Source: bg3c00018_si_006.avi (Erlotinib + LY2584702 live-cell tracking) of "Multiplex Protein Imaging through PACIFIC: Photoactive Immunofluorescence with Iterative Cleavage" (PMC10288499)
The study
The authors develop an iterative multiplex immunofluorescence method and combine it with live-cell tracking to study signalling and motility in U87 human glioblastoma cells.

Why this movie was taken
It is one of a set of control, single-drug and combined-drug recordings. Cells were seeded in a 35 mm dish overnight, then given fresh medium with drugs, here probably erlotinib (EGFR inhibitor) plus LY2584702 (p70S6K inhibitor), and filmed in an incubator for 16 h at 2-min intervals (481 frames). Single panel; cells are grey on black, and no fluorescent marker is mentioned. White circles and coloured lines are overlays, apparently from TrackMate (Fiji), marking tracked cells and their trajectories; full paths are drawn in both the first and last frames. The meaning of the line colours is not stated. No scale bar or clock.

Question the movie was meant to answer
How do individual U87 cells move over 16 h under this treatment, and how confined are their paths?

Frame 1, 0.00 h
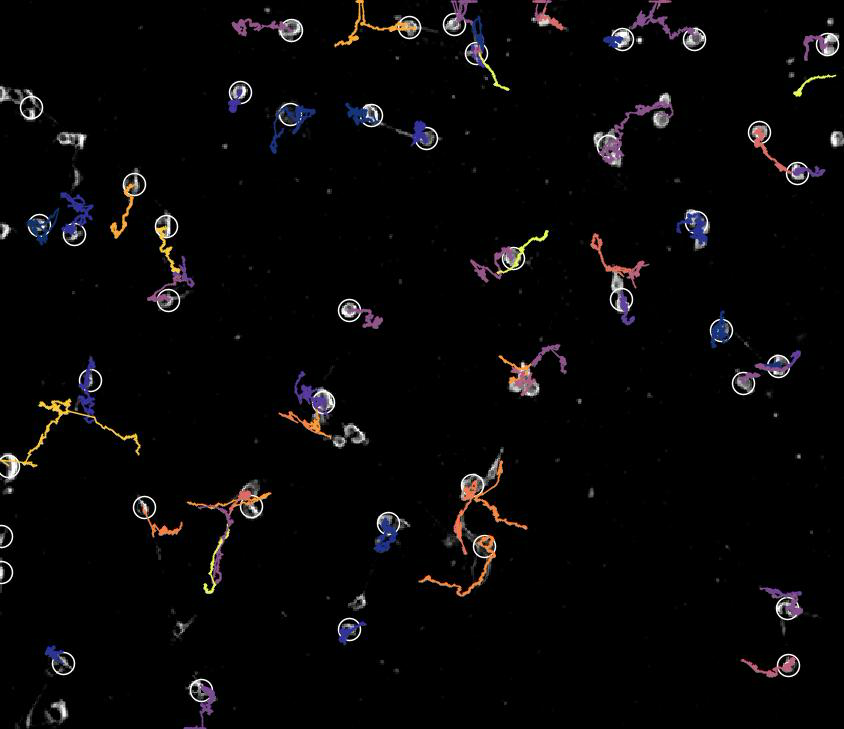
These are U87 glioblastoma cells, adherent tumour cells that crawl individually: actin polymerisation pushes out a leading process, integrin adhesions grip the dish, and actomyosin contraction pulls the body forward. From other work, EGFR feeds this machinery through Ras-ERK and PI3K-Akt-mTORC1, with p70S6K downstream of mTORC1 promoting protein synthesis and, in some cells, actin remodelling. U87 cells lack PTEN, so Akt signalling can persist when EGFR is blocked; adding a p70S6K inhibitor, the probable treatment here, tests whether closing that lower branch restrains movement further. S6K inhibition can also relieve negative feedback onto PI3K, so the outcome is not obvious.

At the start the cells are sparse, single or in small groups, with much open substrate. Most bodies look compact and rounded, while a few are elongated or extend thin processes, one reaching toward a neighbour, so some polarity is present. Rounding may reflect incomplete spreading or early drug action, though thin lamellae could be too faint to show.

The overlaid paths cover the whole recording, so they preview mixed behaviour: many cells stay within a few body widths, others travel farther. Branched paths could mark divisions or identity swaps between touching cells; one frame cannot distinguish these.

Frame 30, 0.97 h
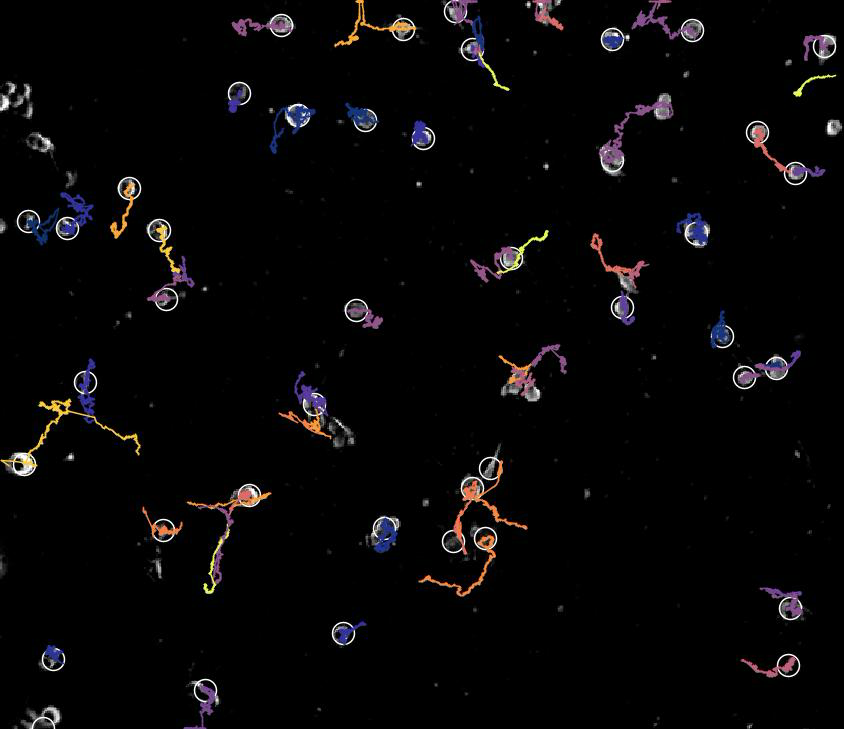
Over this first hour the U87 cells lose two of their long bridges, and the way these fail shows that they were under tension. In the lower left, a small body sits about six body widths from a tracked cell, with pieces of a thin strand visible between them. Between 0.30 and 0.43 h the two snap together: the small body is pulled almost four body widths in about eight minutes, while the tracked cell is dragged a little over one body width the opposite way. Crawling is far slower than this, so the likely cause is release of a weak attachment followed by elastic and actomyosin recoil of the tether.

The process between two upper cells parts at about 0.13 h, leaving a short stub on one cell that is gone within minutes, as a taut process would after its grip fails.

Most other tracked bodies move less than a cell width, in differing directions, so adhesions probably turn over without one protrusion dominating. The bright, round cell at the lower left edge slides inward by about a body width in the first 0.2 h, which suggests weak attachment. Near the lower centre, tracking starts on an elongated cell already present at 0 h, so it is not a new daughter. Without a control here, limited movement cannot be attributed to the drugs.

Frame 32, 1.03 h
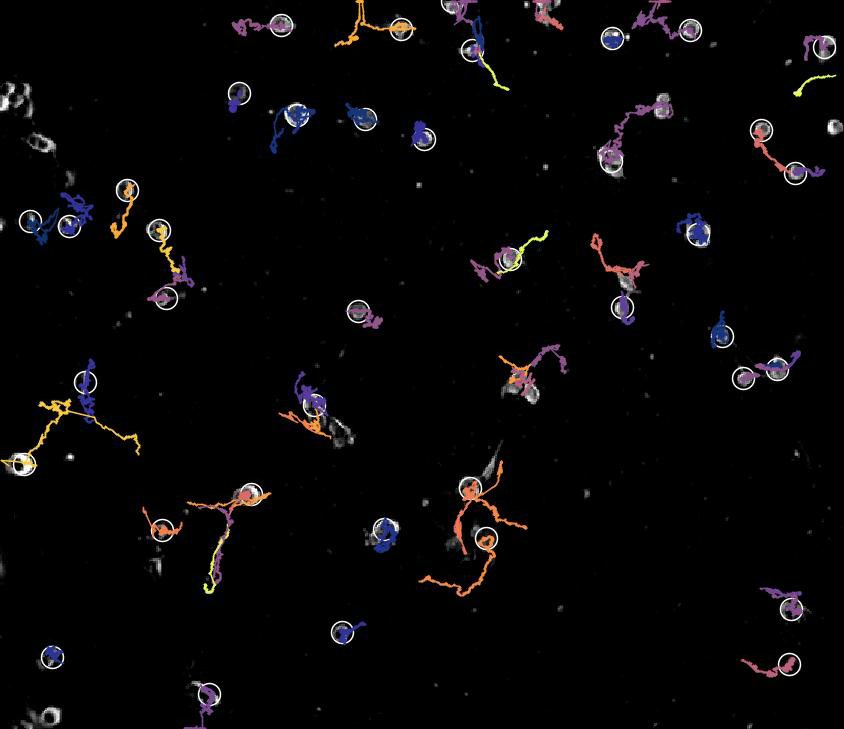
The U87 cells remain attached and essentially in place over these four minutes. Most shift by only a small fraction of a body width, which fits slow mesenchymal crawling: adhesions must form, bear load and release before a body can advance, so several minutes usually yield little net travel. The slightly larger shifts of a cell at the upper right and one near the bottom edge are not shared by their neighbours, but are small enough to be shape change or tracking error.

All cells and markers vanish at 1.00 h and return almost unchanged two minutes later, so this is a lost image, not detachment or death. Two lower-central cells come back without tracking circles although their bodies are still visible. The upper one still has its tapered, spindle-like form, so its polarity, probably supported by actin and microtubules, outlasts the gap. Its track's end, like its late start, reflects detection rather than cell fate.

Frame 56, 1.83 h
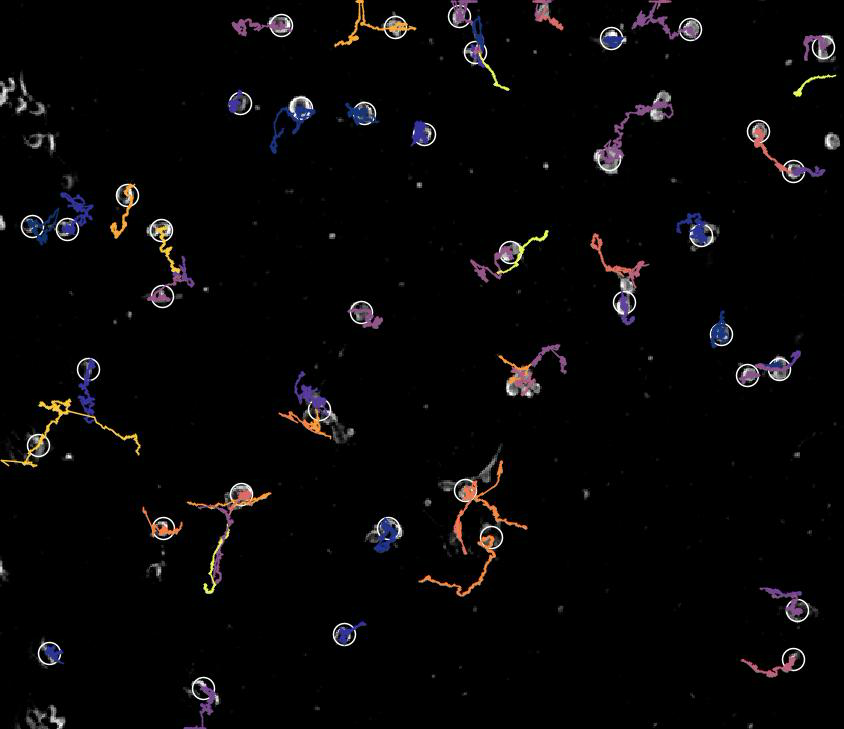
The clearest change is a U87 cell near the lower left edge that goes from compact to spread while it starts to crawl. It stays bright and rounded until about 1.2 h, then moves inward by roughly a body width. Most of that travel comes between 1.2 and 1.6 h, and its body dims and loses its sharp rim along the way. Dimming with a diffuse margin fits flattening: lamellipodial actin and new adhesions probably widen its grip, giving traction for the move. Delayed attachment or re-spreading after mitosis could both explain this, but no division is seen.

The cell just above it advances about half a body width along a nearly straight line, so some persistence is present. Most other tracked cells shift only slightly, in differing directions. The lower-central spindle cell keeps its tapered process, while its base broadens beside a neighbour, perhaps through contact or spreading. Whatever the drugs are doing, spreading and crawling remain possible in at least some cells.

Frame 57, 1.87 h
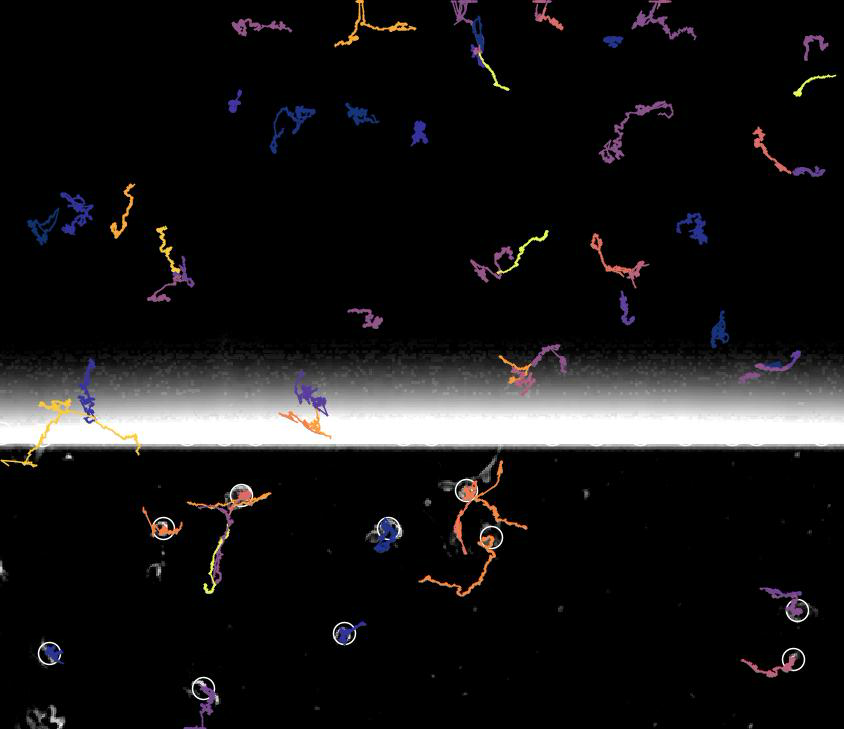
The U87 cells that can still be seen, those in the lower half of the field, stay attached and essentially in place over these two minutes. That fits the slow adhesion turnover already described. The lower-central spindle cell keeps its tapered process, and the cells around it shift by no more than a small fraction of a body width, so nothing suggests a shared contraction, detachment or a sudden change in the medium.

The cells in the upper half cannot be assessed, because a readout or illumination fault blacks out that region and saturates a band across the middle. Their disappearance is not death, and the bright band is not a cellular response. The fault does matter for the motility measurement: several tracking circles sit along the sharp edge of the band where no cells can be distinguished, so they are probably false detections. If any were linked to real cells, they could add false steps to those paths.

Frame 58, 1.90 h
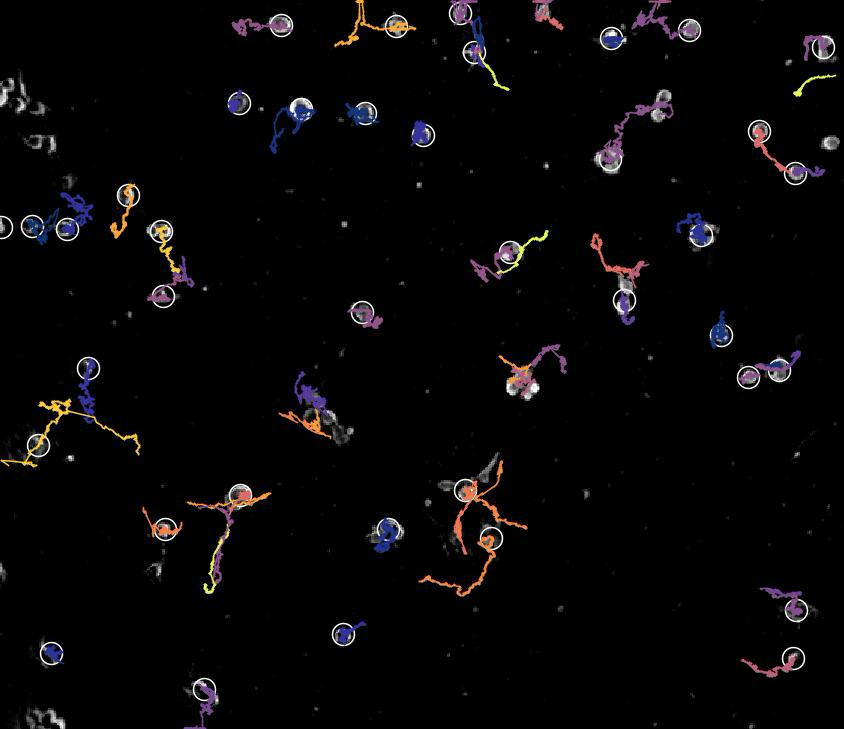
The U87 cells in the upper half were still attached through the fault: with the image restored, they reappear as compact or slightly elongated bodies on or beside their own paths. A real detachment would not reverse in two minutes, because lost adhesions and spread shape take much longer to rebuild. The lower-half cells, visible in both frames, shift by only a small fraction of a body width. The cell near the lower left edge remains dim and diffuse, so its flattened state probably persists. The circles along the band's edge have gone, which supports the view that they were false detections.

Just right of centre, several bright, rounded cells sit against a dimmer one. They may be weakly spread cells held together by contact, or recent daughters, but no division is seen here. This group has no tracking circles, nor does a touching pair at the upper right, so the tracks may under-represent cells in contact, whose neighbours could restrain or redirect movement.

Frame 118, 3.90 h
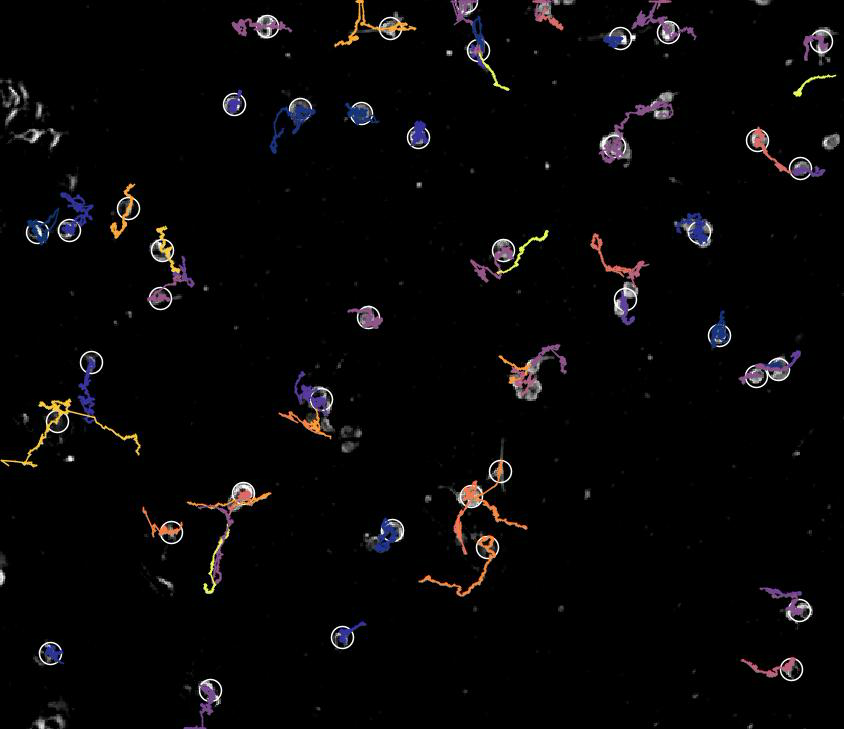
The U87 cells now show several kinds of motility rather than mere shuffling. The flattened cell near the lower left edge keeps crawling inward, gaining over a body width at a fairly steady pace; lamellipodial protrusion and rear release probably stay coupled in one direction. A cell at the upper right also drifts steadily by almost a body width toward its neighbour. Farther down the right side, two tracked cells close their gap mostly between 2.6 and 3.2 h, then stay side by side, perhaps held by contact.

Other cells change shape without travelling. The one above that pair extends a process whose direction changes while its body stays put, as if no protrusion wins enough traction. The untracked cluster right of centre dims into larger bodies with dark centres, supporting spreading of weakly attached cells. The lower-central spindle cell narrows to a thin process, yet it is tracked only from about 3.6 h, so its path omits earlier behaviour.

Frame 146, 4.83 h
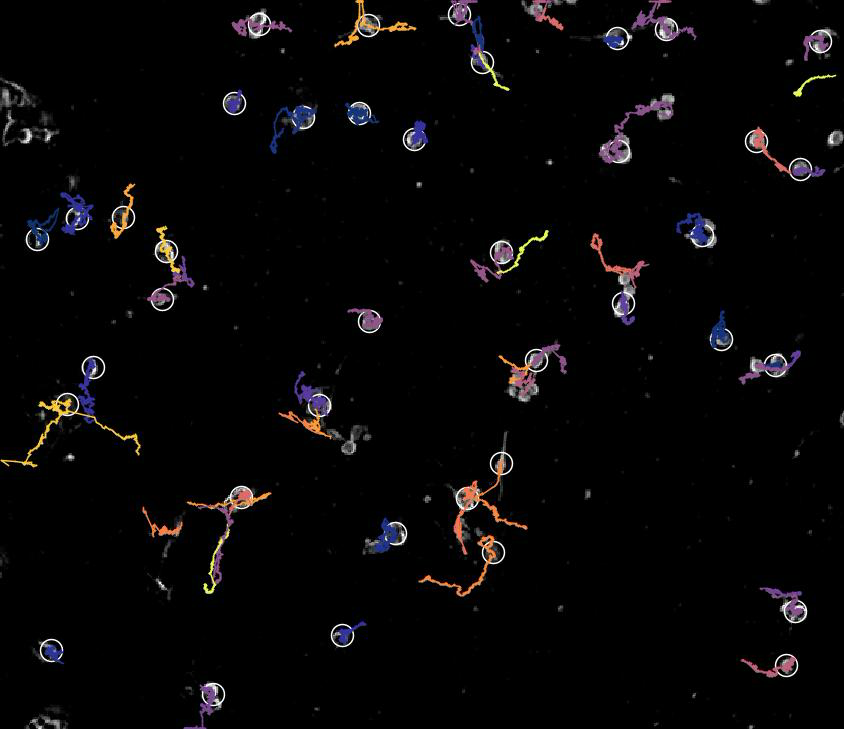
One U87 cell right of centre probably divides, just above a tracked neighbour. It is a single compact body with a smooth, bright rim at 3.90 h and stays so until about 4.17 h; it then brightens at one end and pinches into two smaller lobes joined by a thin neck between about 4.27 and 4.43 h. A stable rounded body splitting within about ten minutes fits cytokinesis, in which an actomyosin ring constricts the cell and leaves a midbody bridge. Two stacked cells sliding apart is less likely but cannot be excluded without a nuclear label. The pair to its lower right instead remains together. One partner loses its circle after 4.27 h while its body remains visible, so detection fails, not the cell.

Elsewhere, directional crawling continues without bursts. The flattened cell near the lower left edge advances by about another body width, and a cell at the top edge travels a similar distance, so protrusion and rear release can stay aligned for almost an hour. Most others wander by less, with their adhesions probably cycling without stable polarity. A cell in the clustered group becomes tracked from about 4.30 h; it was already present, so this is not a birth.

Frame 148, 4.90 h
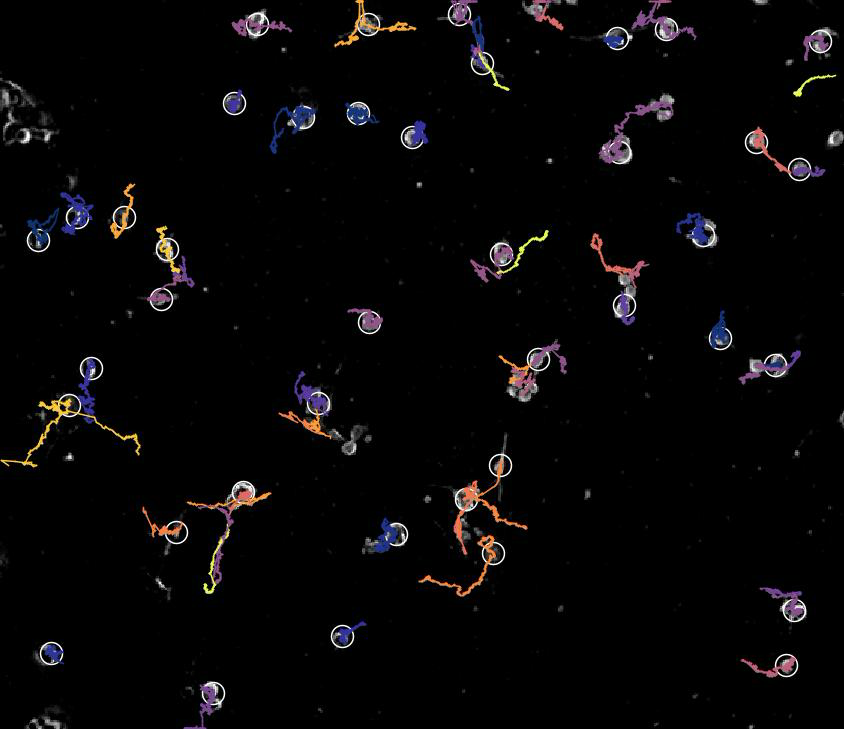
The U87 cells stay attached and keep their shapes over these four minutes, as expected when adhesions turn over too slowly for much net travel. All cell bodies vanish at 4.87 h and return at 4.90 h nearly where they were, so this is another lost image, not detachment or death. Right of centre, the two probable daughters are still in contact, so whatever joins them, a midbody bridge or cell-cell adhesion, holds at this timescale.

No tracked cell shifts by more than about a sixth of a body width, which is within what shape change or re-centring of the tracker would give. Three cells gain circles, among them a faint, elongated one in the lower left whose thin process was already visible, so this is renewed detection, not a birth.

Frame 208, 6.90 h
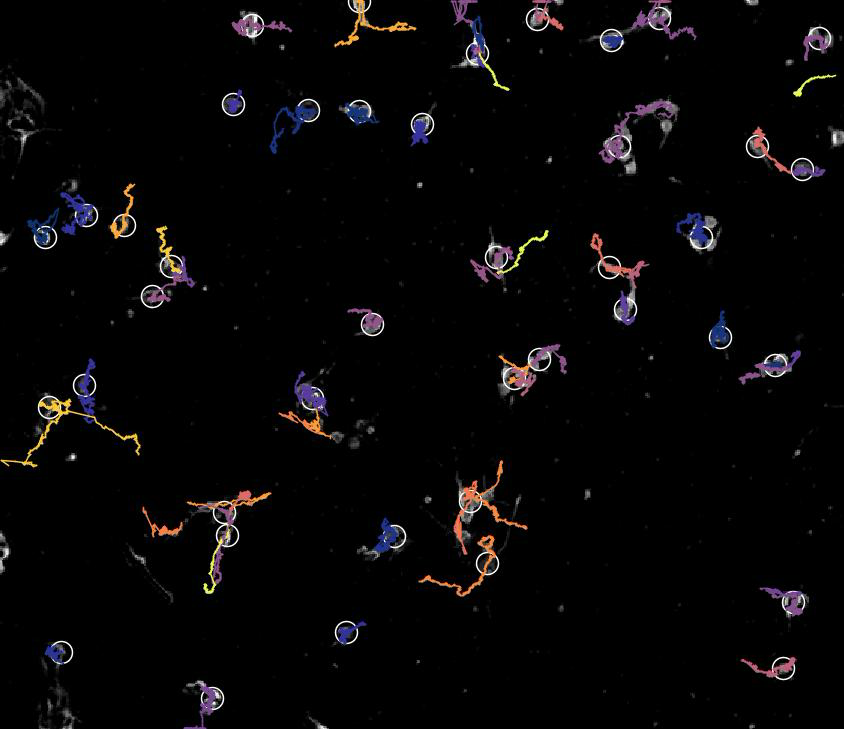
Many U87 cells now flatten and extend processes, so spreading and polarisation continue even where net travel is small. In the lower-central group, a compact cell becomes star-shaped with several faint arms, probably actin- and microtubule-supported, while its spindle-shaped neighbour draws closer until separate detection fails. Near the lower left, a small body lengthens severalfold into a thin process, mostly after 5.2 h.

The bright, rounded mass nearby holds its place until about 5.3 h, then dims and comes apart: a second body emerges beside it from about 5.4 h and has its own circle by 6.37 h. Two bodies already lay against each other there at 0 h, and the mass stayed round for over four hours, much too long for an ordinary mitosis, so two stacked cells are probably spreading off one another rather than dividing.

At the top edge, a cell crawls about two body widths and runs onto its neighbour by 6.6 h, after which they are detected as one. Right of centre, the upper probable daughter moves away and gains its own circle by 6.3 h, while the lower one stretches along the tracked cell beneath. The flattened cell by the left edge barely advances until about 6.2 h, then backs up almost a body width: its front-rear polarity is persistent but reversible.

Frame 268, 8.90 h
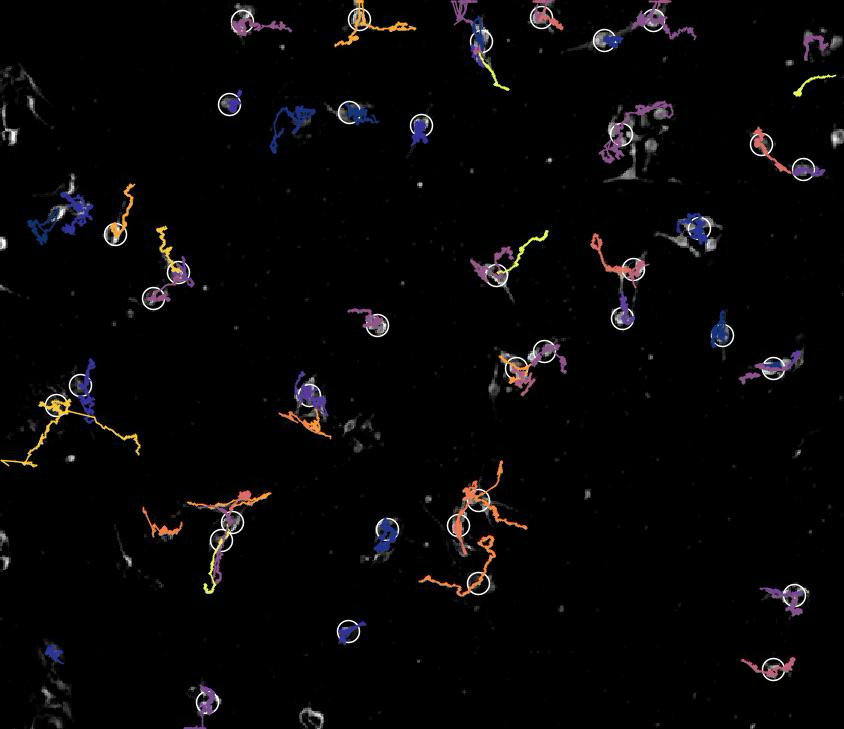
The U87 cells keep spreading and polarising, with more change in shape than in position. In the upper-right group, a body beneath the tracked cell sends arms out to both sides from about 7.4 h and has a broad, straight-edged base by 7.90 h. The cluster below it sends out a long process by 8.90 h, and untracked rounded cells near the centre become angular with short arms. New adhesions and cytoskeletal extension probably drive these shape changes, which centroid tracks largely miss.

Right of centre, the two probable daughters come back together. The upper one moves sideways by about a body width, mostly before 7.6 h, and the lower one, a compact oval body, climbs from the tracked cell beneath until it lies beside its partner by about 8.5 h. It leaves a thin strand behind, which fits a retraction fibre. The cell to their left extends a process ahead as it advances, then slows after 7.90 h, suggesting traction along that process.

The lower-left flattened cell reverses twice: it backs up by a further half body width until about 7.4 h, pauses, then creeps forward again from about 7.9 h by most of a body width. Its front therefore re-forms on the original side. The lower-central neighbours alternate between one, two and no detections, so contact blurs their identities without indicating division or loss.

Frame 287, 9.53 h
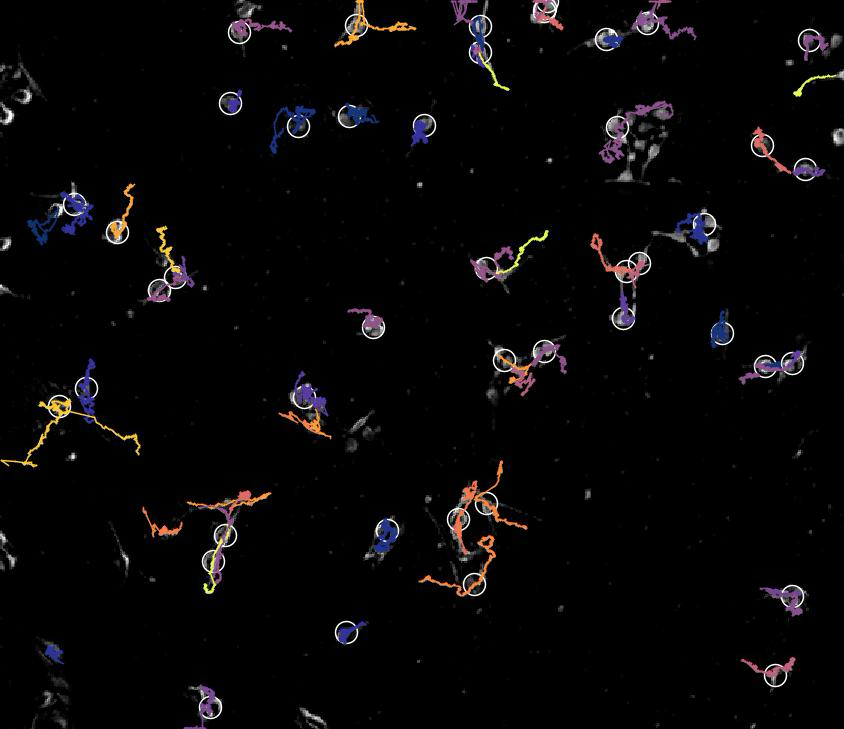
The U87 cells keep rearranging locally, with contacts forming and loosening in different places. In the left-middle pair, the lower cell advances until the gap roughly halves, with the approach clearest after 9.2 h. In the lower left, two neighbours move the same way by about half to one body width, the leader farther, so they may share a direction or influence each other through contact.

The right-side pair is resolved as two cells again from 9.43 h, confirming that detection failed earlier. Near the top, the two cells that ran together at about 6.6 h become two detections that move apart after 9.2 h, so this is separation of neighbours rather than division. Right of centre, the two probable daughters are now circled separately from 9.2 h, and each trails its own thin strand to the tracked cell beneath, so both probably keep an attachment there while they pull away.

The cluster above extends its process farther toward these two, while an untracked rounded pair near the centre elongates into a spindle. The broad base in the upper-right group keeps its place with its side arms still spread, as a well-adhered margin would.

